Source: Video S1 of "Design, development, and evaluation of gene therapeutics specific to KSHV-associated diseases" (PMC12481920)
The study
The authors build an AAV8 gene-therapy vector (AAV8-TR2-OriP-TK) carrying an engineered thymidine kinase under control elements from Kaposi sarcoma-associated herpesvirus (KSHV). Thymidine kinase converts the prodrug ganciclovir (GCV) into a toxic compound. They test the vector in cultured cells, with GCV alone or combined with the anti-cancer drugs OTX015 or SAHA.

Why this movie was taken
It is one of four time-lapses of KSHV-infected cells under different treatments; this one is the mock treatment (no GCV, OTX015 or SAHA). The caption does not name the cell line; it is probably iSLK/KSHV, a human kidney-derived line, and the cells were probably transduced with the vector. Grey is transmitted light. Green is not defined for this movie; it is probably the GFP carried by the KSHV genome, marking infected cells. Single panel, field 0.93 x 0.69 mm, scale bar 400 µm. The printed clock runs from 0d 0h to 3d 18h, with frames probably about 3 h apart.

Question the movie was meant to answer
How do the number, shape and green signal of the cells change over about four days under mock treatment?

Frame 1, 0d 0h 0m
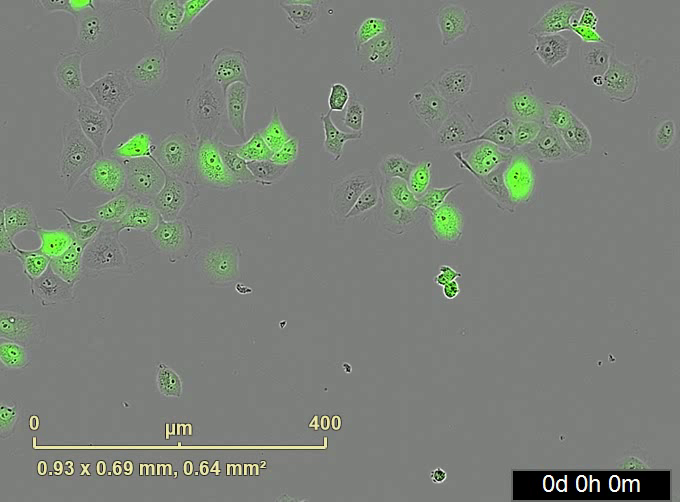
These are probably iSLK cells, a human kidney-derived adherent line carrying KSHV. In latently infected cells, from other work, the viral genome persists as a circular episome that the viral protein LANA tethers to host chromosomes, so daughters inherit it when the cell divides (PMC4982378), though not always in equal numbers: in B cells KSHV episomes cluster and partition randomly (PMC8402831). GFP encoded in that genome, if that is the reporter here, marks infected cells. The cells have probably also received the vector, whose thymidine kinase would phosphorylate ganciclovir, letting host kinases complete a nucleotide that disrupts DNA synthesis. Without the prodrug, the kinase lacks its toxic substrate, so this culture tests how infected cells grow when the killing system is not triggered.

At the start the culture is sparse and mostly healthy, covering about a third of the ground. The cells lie flat, with thin spread margins and clear nuclei containing dark nucleoli, and they gather in loose islands in the upper half, leaving most of the lower half free for growth. Reporter level differs widely between neighbours, from nearly undetectable to intense, probably reflecting episome number, viral promoter activity or cell thickness; dim cells are not necessarily uninfected, because a KSHV-borne GFP can be silenced while the episome persists (PMC4234296, in rat mesenchymal cells). A few cells are rounded; the small, lumpy cluster below the islands could be blebbing, dividing or dying, and one frame cannot settle that.

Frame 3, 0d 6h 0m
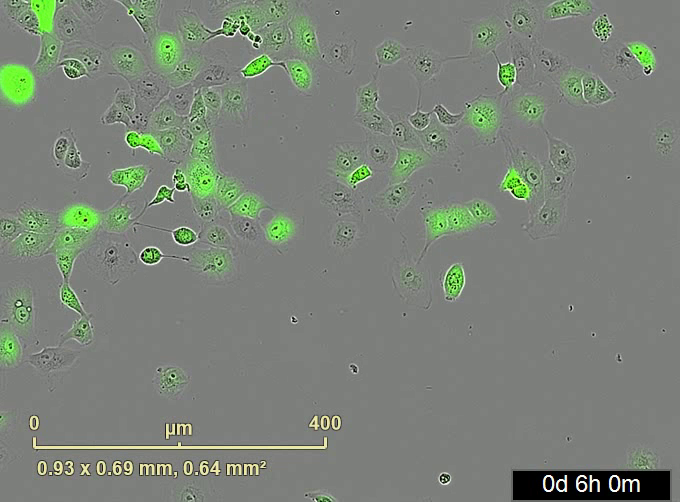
The culture is filling in by division and migration. One clear division is at the left edge of the island, where a flat, isolated cell at 3 h has become two small cells pressed together, probably sisters. In the right-hand island the single most intense cell has likewise become two compact, adjoining cells, both intense. If LANA tethering works as expected, each daughter inherited viral episomes. Other cells move in from beyond the field's upper edge, including two very large, intensely reporter-positive ones, so not all of the higher density comes from division.

Several cells inside the island are now compact and refractile, two of them trailing long thin processes. They have probably pulled in their margins while still anchored, either around mitosis or contracting under stress; three-hour sampling cannot separate these. Rounding also thickens a cell, so its stronger signal need not mean more viral expression.

The beaded bodies near the upper edge are blebbing cells, whether dying or dividing. The lumpy cluster below the islands has already resolved into an intact oval cell by 3 h, so blebbing here can be reversible.

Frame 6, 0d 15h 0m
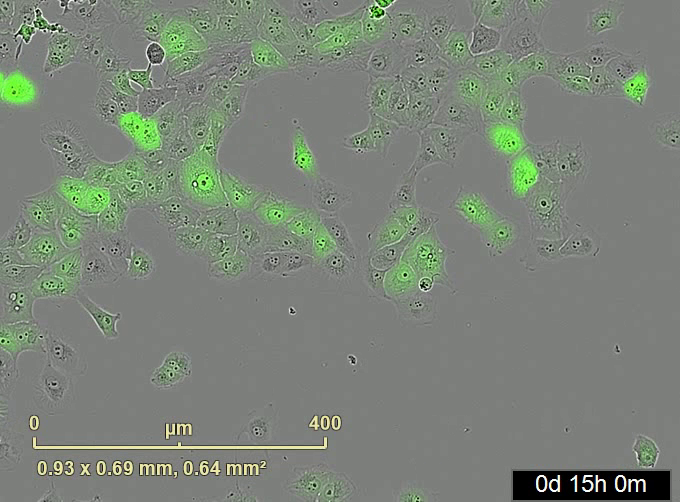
The culture is proliferating, and division plus spreading at the island margins is joining the islands into a branching sheet, while much of the lower field stays open. The clearest division is in the isolated cell at lower left: it rounds up with a dark central band, probably chromosomes at metaphase, by 9 h, flattens by 12 h, and is plainly two adjoining cells by 15 h.

The two compact, intensely reporter-positive cells in the right-hand island separate and flatten, both staying bright. They are probably sisters, since a single intense cell stood there at 3 h; this fits shared episome inheritance, but shared cytoplasmic GFP alone would suffice.

Blebbing proves mostly transient. The beaded bodies at the upper edge give way to flat cells by 9 h, and later ones in the centre do so within three hours, so many are probably cells blebbing during or after mitosis, although detachment of some dead cells remains possible. The intense oval cell has probably spread into a broad, dimmer cell, supporting thickness as one source of its brightness.

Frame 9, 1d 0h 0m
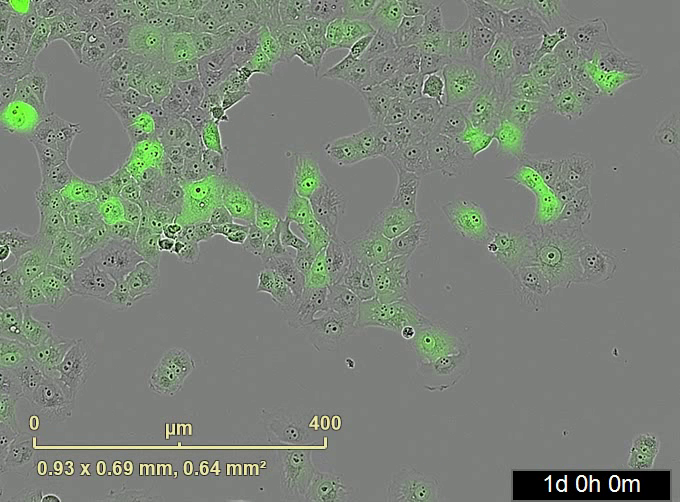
Division is now raising density visibly, and the culture is joining up through migration as well; cells cover about three-fifths of the ground. The two intense probable sisters in the right-hand island are still two cells at 21 h but appear as four bright cells at 1d 0h, about 15–21 h after their mother divided. Dividing within the same three hours strengthens the case that they are sisters, and their descendants' persistent signal fits episome inheritance, though diluted GFP carry-over could still contribute. In the left island, a bright cell rounds up at 21 h with a dark bar, probably its metaphase plate, and three bright cells or nuclei follow where there were two.

The central group advances into open space behind broad, flat cells, while the left island links to it. Yet part of the left island's lower edge has pulled back, leaving compact, refractile cells; contraction, mitosis or early death could explain them.

The largest reporter-positive cell, with its oversized nucleus, persists without dividing. It may be polyploid, showing that proliferation is uneven even without ganciclovir.

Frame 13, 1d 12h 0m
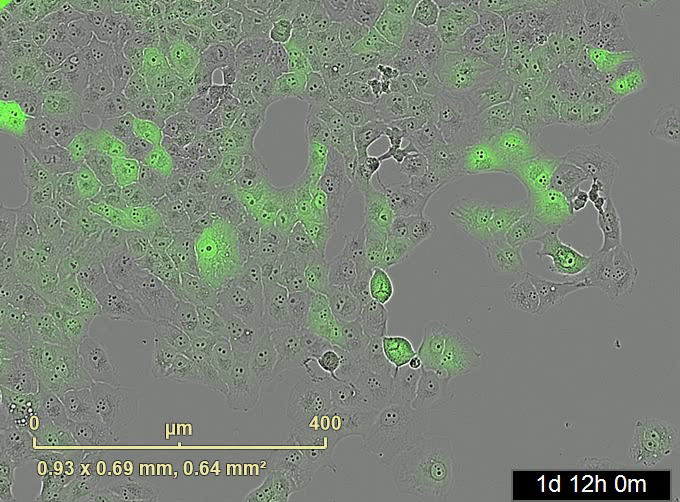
The culture is changing from a branched network into a near-continuous sheet, as division supplies cells and spreading closes the spaces between them. The left island's notch nearly disappears, the central gap becomes encircled and shrinks, and the front moves well into the open lower area.

The isolated sister pair at lower left rounds up together into a refractile cluster at 1d 6h, about 18–21 h after its mother's division, then flattens, apparently as four cells, as the sheet reaches it. That suggests a cycle somewhat under a day. Another cell shows a probable metaphase bar at 1d 9h, and two compact, reporter-positive cells at the current front may be dividing too.

The compact cells at the left island's lower edge respread within three hours, favouring mitosis or contraction over death. The left island's intense cells have become more numerous, flatter and dimmer, consistent with GFP shared between daughters and thinner cells; episome loss need not be involved. The oversized cell still keeps one large nucleus.

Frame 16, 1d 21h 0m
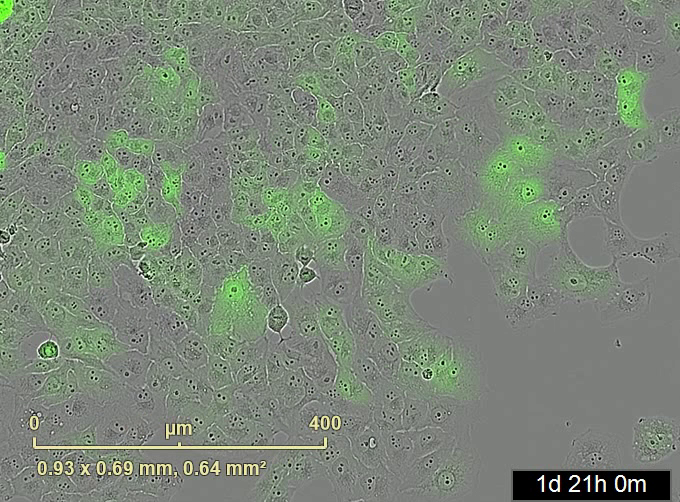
The culture has become a nearly continuous epithelial sheet: the central gap shrinks by 1d 15h and is closed by 1d 18h, while cells fill the lower-left bay and the gap between the right-hand groups. Division continues inside the crowded sheet. A round cell above the oversized cell shows a probable metaphase plate at 1d 15h, and another near it shows a similar bar now, so contact has not yet stopped proliferation.

The contracted reporter-positive cell at the right-hand gap keeps a stretched, star-like shape through 1d 18h, then flattens with one nucleus. That favours contraction between anchored processes over mitosis. The compact front cells respread by 1d 15h, but division remains unproven.

The four presumed sister descendants spread and dim but still appear as four about 21 h after division, so cycle length probably varies. One small, dense body at the front persists throughout without respreading, probably a dead cell or fragment. Such loss is minor beside growth; the intense left-island cluster remains reporter-positive.

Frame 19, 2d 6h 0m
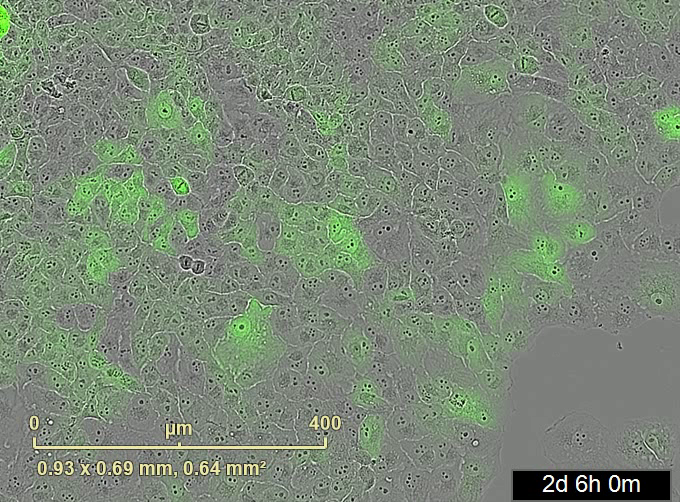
The epithelial sheet is closing its remaining internal spaces by collective movement while cells keep dividing in crowded areas. The bay between the central and right-hand groups fills, and the small enclosed gap beside the latter narrows by 2d 3h and closes by 2d 6h. The large reporter-positive cell below that gap, the one that had contracted into a star, travels roughly 110 µm outward with its single nucleus, while loose debris on the bare ground ahead of the front stays put, so this is real cell migration, perhaps aided by crowding behind.

One of the four presumed sister descendants becomes two cells by 2d 0h, about a day after the previous division; the others remain undivided, supporting variable cycle length. Both daughters stay reporter-positive, fitting inherited episomes or GFP. An intense left-island cell shows a probable metaphase plate now, and a compact pair below it looks newly divided.

A ragged, beaded cluster appears at upper left at 2d 3h, and at 2d 6h a similar one lies some 40 µm away, more likely a second group of cells than the same one lingering; each could be blebbing around mitosis or dying. The bright pair at the right edge migrates outward, so its shrinking visible signal need not mean reporter loss.

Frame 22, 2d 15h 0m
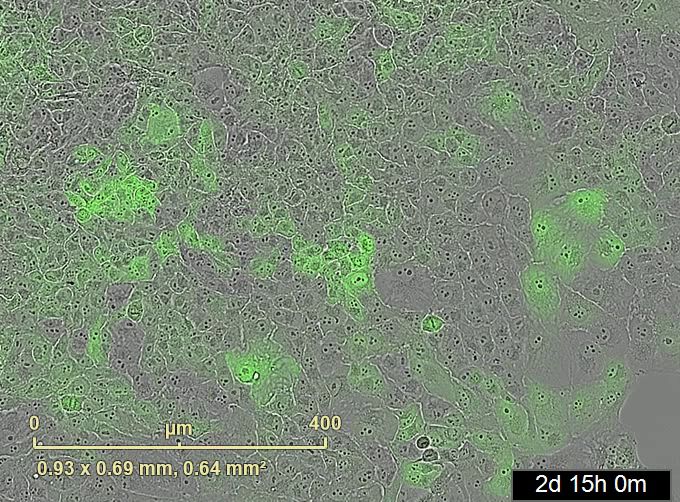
The sheet is closing most of the remaining open ground, with the upper front meeting the lower-right cells by 2d 12h and leaving a small pocket at the right. Migration extends well behind the edge: the oversized cell and a second large cell, pale and reporter-dim in the middle of the sheet, shift roughly 60–70 µm in the same general direction, probably through coordinated crawling and crowding pressure.

Division also continues. At 2d 9h, a reporter-dim and a reporter-positive cell near the front show probable metaphase plates; both round cells give way to flat cells by 2d 12h. A reporter-positive cell below the pale cell shows another plate now. Not every rounding yields daughters: a large single-nucleus, reporter-positive cell at upper left apparently balls up into an intense sphere at 2d 9h, and by 2d 12h one broad, smooth cell lies there instead of two. No plate is seen, so it may have failed to divide or merely contracted.

The intense left-island cells pack tightly together, so their stronger signal may reflect thickness rather than viral activation. The five bright right-hand cells keep their signal without clear division. Ragged clusters remain brief: the upper-left one is gone by 2d 9h, and another below the pale cell vanishes within three hours, so blebbing with recovery is as plausible as death and detachment.

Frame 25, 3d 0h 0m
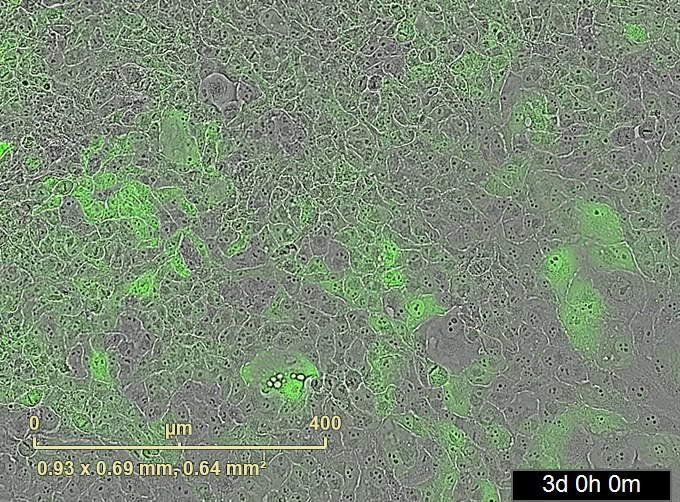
The culture has become confluent: the last pocket at the right shrinks to a remnant by 2d 21h and is covered by 3d 0h. Cells still move and divide. The pale, reporter-dim cell travels about 100 µm in the same outward direction, keeping one nucleus. The reporter-positive cell dividing below it gives way to flat cells by 2d 18h, and a reporter-positive cell there now shows a probable metaphase plate.

The packed left and central reporter-positive clusters loosen into strands among dim neighbours. Cell rearrangement and thinning explain their patchier signal without requiring episome loss.

The oversized reporter-positive cell, followed since the first day with one large nucleus, now gains a cluster of round, refractile bodies, from about one beside the nucleus at 2d 15h to many now, and the nucleus becomes hard to see. These could be vacuoles, lipid droplets or engulfed debris; stress in a cell that has stopped dividing is possible, but it stays attached. Beside the right-hand group, a contracted dim cell at 2d 18h precedes dark, beaded bodies at 2d 21h that are gone now; death or recovery from blebbing would fit.

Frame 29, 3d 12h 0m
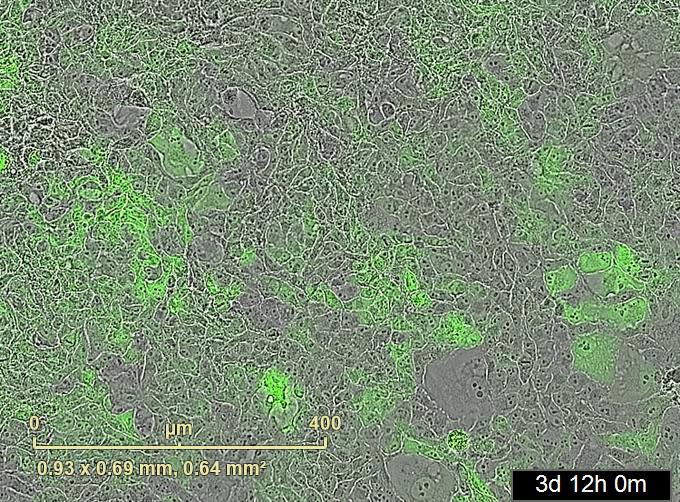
The confluent sheet is still dividing, but by packing rather than spreading. A reporter-positive cell above the large pale cell rounds up with a probable metaphase plate at 3d 9h and has flattened by 3d 12h. A dim cell in the sheet between the pale cell and the right-hand group shows a probable plate now. Contact has therefore still not stopped the cycle. The bright right-hand group reorganises from broad cells into more, smaller ones around a dim neighbour; division is likely, though no plate is seen there. The crowded upper-left area turns coarse and hard to resolve, perhaps through piling up or defocus.

The pale cell enlarges yet keeps one nucleus, consistent with growth without division. The oversized cell with refractile bodies contracts as most of them disappear, possibly by fusion, expulsion or digestion, so its fate is unclear.

Below the pale cell, a rounded reporter-positive cell turns granular between 3d 9h and now. Apoptosis is likely, since it looks like the rounded, granular bodies that accumulate as cells are lost in the study's companion movies, but a blebbing mitosis remains possible.

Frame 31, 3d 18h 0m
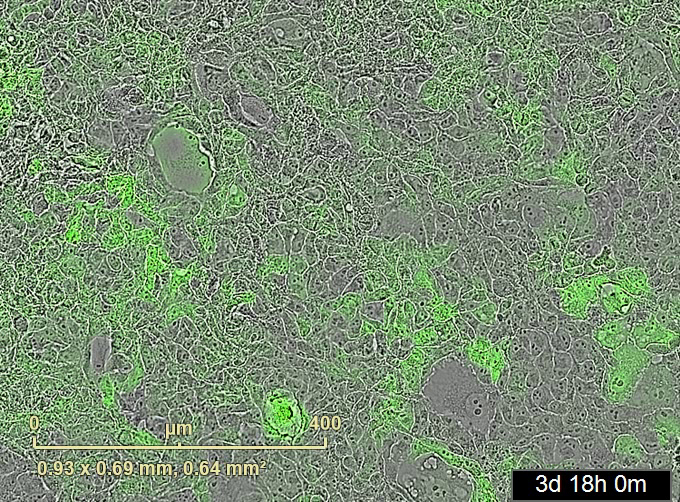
The confluent sheet keeps turning over without ganciclovir: cells divide and rearrange while a few stressed ones round up. The dim cell with a probable metaphase plate near the pale cell gives way to flat cells by 3d 15h. The granular cell below the pale cell is gone by then too, probably through detachment. New dark, beaded bodies appear above the right-hand group, which breaks into upper and lower clusters as neighbours move between them.

The large reporter-positive cell at upper left, apparently the one that balled up and respread undivided on the third day, becomes smooth and oval by 3d 15h, then enlarges with a sharp rim, probably swelling around a vacuole or lifted by trapped fluid. The oversized cell that held refractile bodies becomes a compact, whorled mass ringed by neighbours, suggesting early extrusion or engulfment. Another large, single-nucleus cell near the lower edge has now gained similar round bodies, so these changes fall mainly on oversized cells, perhaps from crowding or their own stress.

Overall, growth outweighs loss over four days; the reporter persists but stays patchy, with no culture-wide collapse.

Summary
These epithelial-like, probably iSLK/KSHV, cells probably carry a kinase that should be harmless without ganciclovir, and the culture grew throughout. Sparse islands covering about a third of the ground at 0d 0h joined into a branching sheet over about three-fifths by 1d 0h. It was nearly continuous over the occupied area by 1d 21h (about nine-tenths) and covered the field by 3d 0h. Division supplied many of the cells: rounded cells with probable metaphase plates gave way to flat ones. One isolated lineage cycled in roughly 18–21 h and a bright one in 15–21 h, but of the latter's four descendants only one divided about a day later. Spreading, migration and entry from outside the field filled the gaps. After confluence, cells kept dividing and packed more tightly, so contact had not stopped the cycle. Many compact or beaded cells recovered, while a few probably died. Reporter-positive cells often had reporter-positive probable descendants, fitting inheritance of LANA-tethered episomes or of GFP itself; spreading and mixing with dim neighbours left the signal patchy. By 3d 18h a few oversized cells looked swollen or vacuolated.

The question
The movie answers it partly. Cell number clearly rises (0d 0h, 1d 0h, 1d 21h), and the sheet is confluent by 3d 0h, with no culture-wide death by 3d 18h. Shape changes from flat, spread cells to smaller, packed ones, with a few oversized or swollen exceptions. Reporter signal persists and covers more area as cells multiply. Displayed signal per covered area falls by about a fifth by 1d 12h, as the most intense cells divide and flatten, then rises to about a fifth above its start by 3d 18h as cells pack. Whether signal per cell, or the infected fraction, truly changes is unclear, because thickness, crowding and undefined display scaling affect brightness. Late cell counts are unreliable in the coarse upper-left area. The three companion movies start sparser and never become confluent: cover peaks near two-thirds or below, two fall to under a third, and rounded, granular bodies accumulate. That supports reading this movie as healthy growth, although the starting densities differ and the treatment in each companion was not identified.

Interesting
1. Several oversized cells keep one large nucleus and migrate without visibly dividing: the intense one followed from the first day, one that contracts into a star and respreads, followed undivided from 0d 3h to 2d 15h, and the pale one followed to 3d 18h. A fourth apparently balls up at 2d 9h and respreads as one cell, which could be a failed division. They may be polyploid or senescent, perhaps through viral effects on the cycle. Persistence is fairly certain; the cause is not. DNA-content imaging, EdU and senescence markers, compared with uninfected cells, and faster imaging of rounding would test it.

2. Reporter level differs strongly between neighbours but looks similar among probable sisters, as in the right-hand group. Episome number or heritable promoter silencing could explain this; silencing of KSHV-borne GFP despite retained episomes is known (PMC4234296), while random partitioning of clustered episomes, reported in B cells (PMC8402831), would tend to make sisters differ. Confidence is moderate because lineages are incomplete. Counting LANA dots in sorted bright and dim cells, with a nuclear label and faster imaging, would separate these explanations.

3. The late abnormal cells trace back to oversized ones. The intense oversized cell gathers refractile bodies (3d 0h), then becomes a whorled mass ringed by neighbours (3d 18h); the cell that balled up at 2d 9h swells into a smooth oval; another single-nucleus giant gains bodies at the end. Similar bodies appear in large cells of a sparse companion culture, so crowding is not required. Vacuolation, engulfment, extrusion or fluid trapped beneath the sheet are possible; confidence in any mechanism is low. Confocal z-stacks with membrane, lysosome, lipid and caspase markers would help, and a lytic-cycle marker would test spontaneous viral reactivation.

